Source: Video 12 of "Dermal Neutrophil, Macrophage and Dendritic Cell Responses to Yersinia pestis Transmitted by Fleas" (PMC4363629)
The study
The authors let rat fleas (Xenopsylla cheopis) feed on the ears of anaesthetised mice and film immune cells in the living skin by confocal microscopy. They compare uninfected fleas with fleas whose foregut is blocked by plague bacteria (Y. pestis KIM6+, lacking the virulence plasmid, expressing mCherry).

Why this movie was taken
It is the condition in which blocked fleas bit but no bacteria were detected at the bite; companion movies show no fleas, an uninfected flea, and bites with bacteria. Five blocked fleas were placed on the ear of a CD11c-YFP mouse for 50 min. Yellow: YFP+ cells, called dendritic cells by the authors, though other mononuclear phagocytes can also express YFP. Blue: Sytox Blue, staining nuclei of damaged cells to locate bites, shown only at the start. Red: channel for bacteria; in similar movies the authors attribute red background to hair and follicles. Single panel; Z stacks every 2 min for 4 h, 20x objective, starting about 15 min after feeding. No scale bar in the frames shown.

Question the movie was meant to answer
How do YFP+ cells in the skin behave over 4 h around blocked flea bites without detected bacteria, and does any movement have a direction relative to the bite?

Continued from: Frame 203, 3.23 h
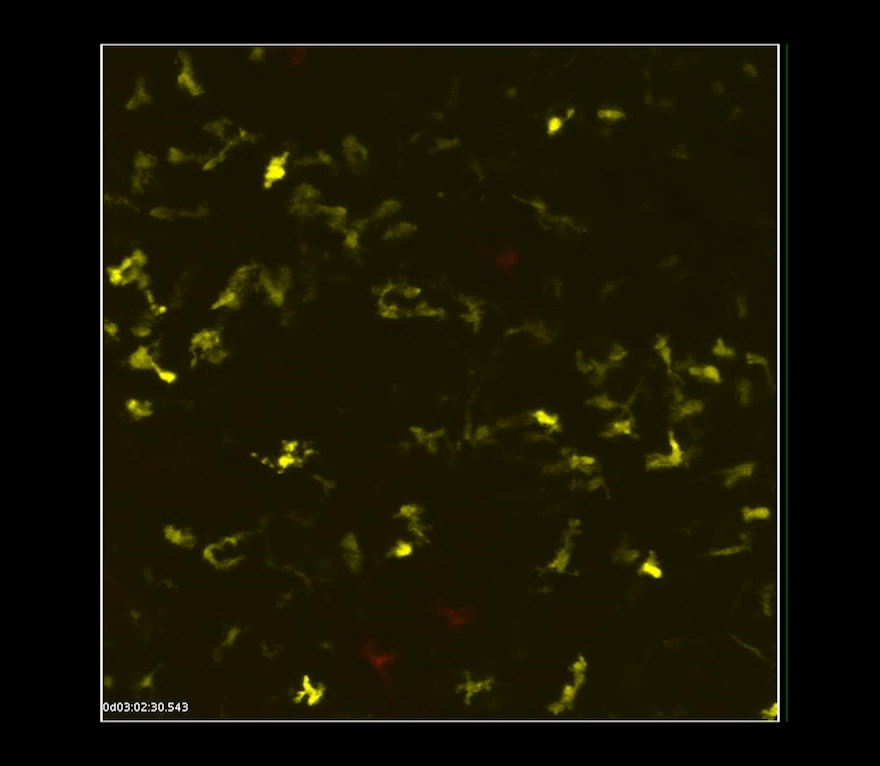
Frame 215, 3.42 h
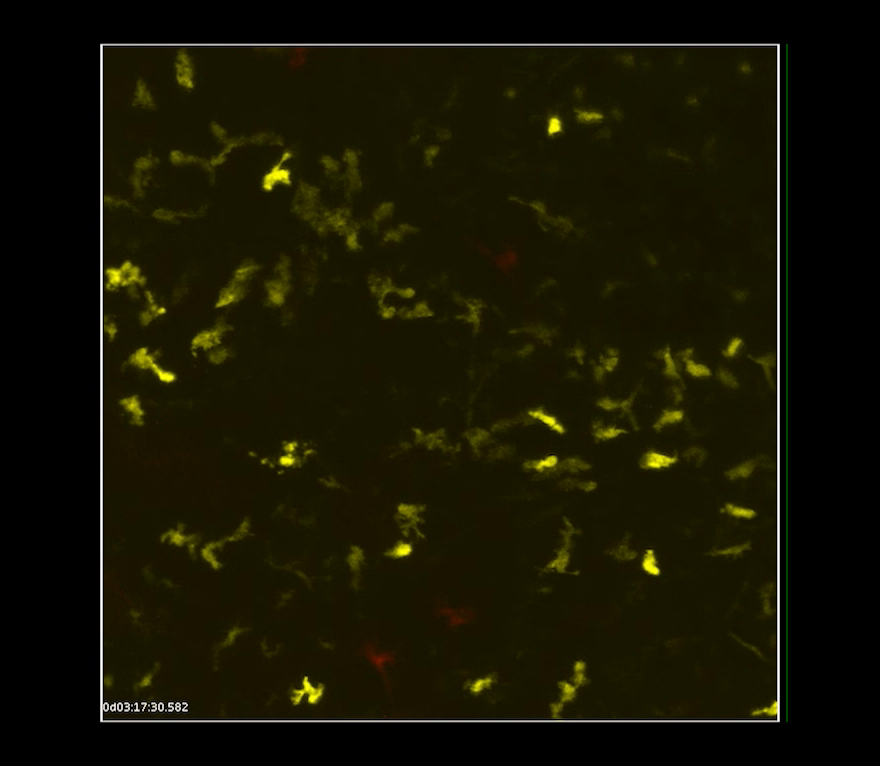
The upright YFP+ cell has completed the turn I suspected. Over 15 min, its upper shaft shortens steadily until it disappears into the broad foot, leaving one compact, sideways body with little net travel. Actin-driven spreading at the new front followed by actomyosin contraction of the old extension would explain this order, although tilting out of plane could contribute.

Nearby, a bright body slides out from among dim neighbours, which hold their places. It is the cell that earlier lay against the upright one: it has passed over the dim branched cell and comes out on the far side, brighter, still on the same heading and more than a body length further on. Its path has shortened the distance to the lower bite almost continuously for over an hour, though that bite is still several body lengths away. A compact cell above it stretches into a slanted rod almost in place, while a cell at the field's edge moves inward on a similar heading.

At the upper bite the dim cells pack closer and cover about 18% of the nearest area, and a further dim cell hangs down toward them from above. About 3.5 h after feeding, one bite therefore has a YFP+ group and the other at most a few cells heading its way; shared guidance by tissue structure could also align these paths.

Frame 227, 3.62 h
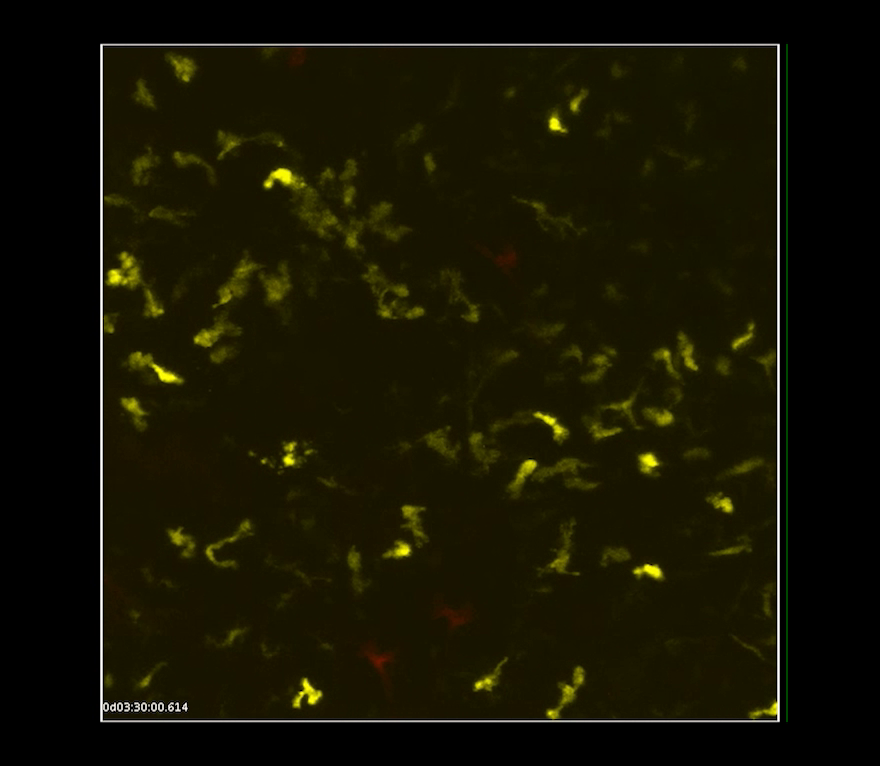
The YFP+ cells keep re-aiming themselves by swapping one extension for another, and at the upper bite this turns a cell toward the group. Over these 12.5 min, the bright cell bordering the bite withdraws a thin process that had pointed away, mostly midway through the interval, and pushes an arched front against the dim cells gathered there. Dim cells from above also close up with the group, so YFP+ cover within about two and a half body lengths of the bite rises from 13% to 19%.

Near the loosened group, the bright crawling cell spreads a lobe obliquely, then draws in its old end to become a slanted rod, moving less than a body length closer to the lower bite. Lower down, an upright cell withdraws its upper knob as its base broadens, ending sideways. Competition between actin-rich fronts, with contraction of the loser, is probably common here, though tilting could mimic it.

Others take different phases: one lobed bright cell gathers into a compact body, a cell near the edge elongates into a rod, and another there crumples while shifting inward by less than a body length. About 3 h 45 min after feeding, turns away from the bites share no orientation, but those around the upper bite point into its group; the lower bite has no group.

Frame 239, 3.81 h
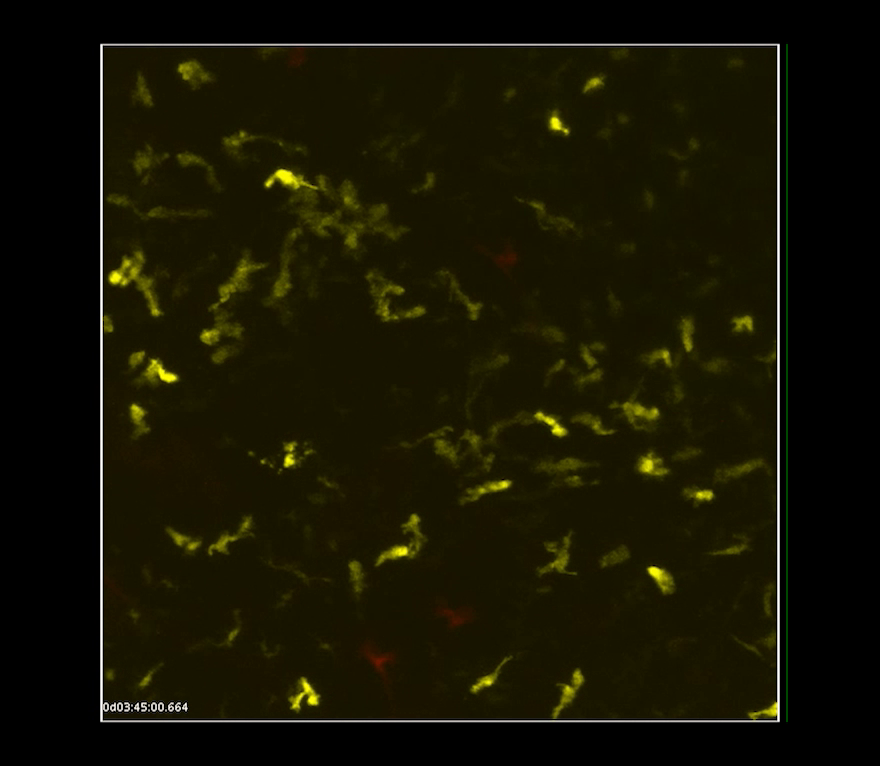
The bright YFP+ cell bordering the upper bite commits to the group: over 15 min it extends a thin pointed process into the dim cells gathered at the former Sytox site. From the other side, a dim cell lengthens and reaches up to the same place with its tip, while members of the group mostly hold their positions. Cells arriving, extending into the group and then staying looks more like local attraction and retention than passing patrol, although chance meetings cannot be excluded from one bite.

The slanted rod turns again and gains ground. Its lower end first puts out a sideways foot, making a bent shape, then its upper end shortens until a nearly level rod points away from its dim neighbours, about a body length closer to the lower bite. Its orientations are short-lived, probably because competing actin-rich fronts keep replacing one another, yet its overall course persists. The edge cell creeps inward on a similar heading.

The compact cell beside a Y-shaped neighbour stretches toward it until their outlines merge, which may be contact or overlap in depth, and a crescent-shaped cell crumples. About 4 h after feeding, the upper bite has a clear YFP+ group without detected bacteria; the lower has only a few cells nearby.

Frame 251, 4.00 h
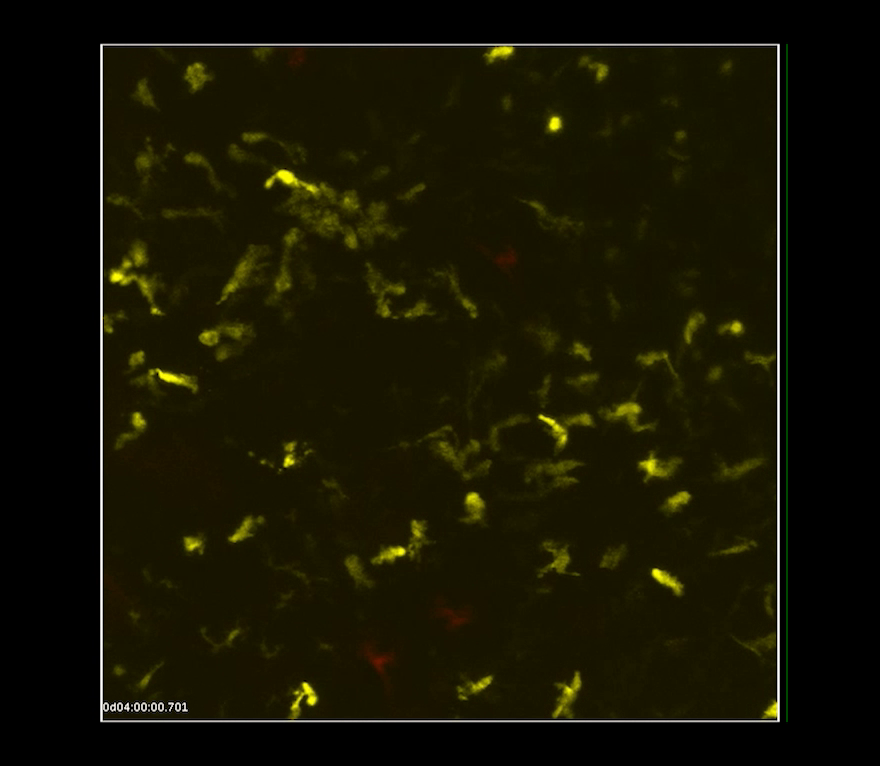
The YFP+ group at the upper bite persists to the end of the 4 h recording. Over the last 15 min the bright cell pushes its process further into it, the dim cells press together into one mass of at least five or six bodies, and they cover about 24% of the surrounding area, against 4% at the start.

The nearly level rod loses that orientation: its far end draws in while a lobe pushes out at right angles, and the body gathers into a compact, upright cell within two body lengths of the lower bite. The bright cell that came in from the field's edge advances most of a body length on a similar heading. Near the opposite edge, a crumpled cell stretches into a long straight rod and advances, while a new bright cell enters at the upper edge from about midway through. Others contract: a bent bright cell rounds up in place, and a cell with a thin process pulls it in. Actin protrusion and actomyosin contraction probably underlie both phases, though tilting could contribute.

About 4 h 15 min after feeding, most of the field still patrols without a common heading, but cells have gathered at one of two bites although no bacteria were detected. Flea damage or saliva may suffice for a slow, local response; undetected bacteria, shared tissue guidance and chance remain possible.

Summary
CD11c-YFP+ mononuclear phagocytes form a dermal surveillance network, combining in-place probing with slow crawling. The opening image marks two small Sytox+ bite sites, with one YFP+ cell lying against the upper site. For the first 40 min on the movie's clock most cells only reshaped; by 1:12 a minority crawled and the star-shaped group had begun to loosen. Cells repeatedly extended one front and withdrew another, probably through actin protrusion and actomyosin contraction.

From about 2:30 cells gathered at the upper bite. One had crawled there from near the upper edge, about five body lengths in 2 h; others joined from the sides and outlines merged by 2:47. A bright bordering cell then turned a process into the group. YFP+ cover within about two and a half body lengths rose from 4% to 24% by 4:00, while the whole field changed only from about 5% to 6%. The lower bite gained no group, although one cell crawled nearly eight body lengths, ending within two of it. No bacteria-like signal appeared; the follicle background stayed put.

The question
Partly answered. Most YFP+ cells reshape or crawl locally with no shared heading. Around the upper bite, however, movement is directional: most tracked movers within four to five body lengths approached it, and the largest gain in YFP+ cover anywhere in the field was centred within a body length of its Sytox spot. The lower bite's gain was unexceptional for this field, and the late inward drift of cells on that side could follow tissue structure. By the same measure, the companion uninfected-flea bite, and every place in the unexposed ear, gained less than the upper bite; each is one movie, and depth and scale may differ. The two bites in the companion movie with transmitted bacteria gained less too, so bacteria do not explain this measure simply. Damage or flea material may thus attract nearby cells after 2-3 h, but two bites in one field cannot exclude chance or undetected bacteria. Crawling alone is not a response, because dermal dendritic cells crawl in resting skin [PMC2583051].

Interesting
1. The upper bite gathers cells while the lower does not. Its wound may differ in depth, saliva or nearby phagocytes. The accumulation is clear and cells are seen crawling in; its cause is uncertain. Tracking cells in 3D relative to many bites, needle punctures and random points would test direction.

2. The largest bright cell, between the bites, has a smooth outline until about 1:20, is knobby by 1:52, separates into pieces between 2:30 and 2:47, and is a small body with fixed puncta by 3:02; its bright area falls by about 80% from its peak. Death by fragmentation is likely, though extreme dendrite thinning or phototoxicity is possible. Imaging a late Sytox or annexin V signal, with lower laser doses, would test this.

3. Some YFP+ cells, including a compact bright one near the upper edge and a thin branched one, hold their sites for 4 h while others crawl, and the cells gathering at the bite are mostly dim. Macrophage-like dermal cells in this reporter were about 50 times dimmer than dendritic cells [PMC2583051], so dim cells might be macrophages, but depth also dims cells. The difference in motility is clear, identity is a guess; staining for CD64, MHC II and CD103 after imaging could resolve it.

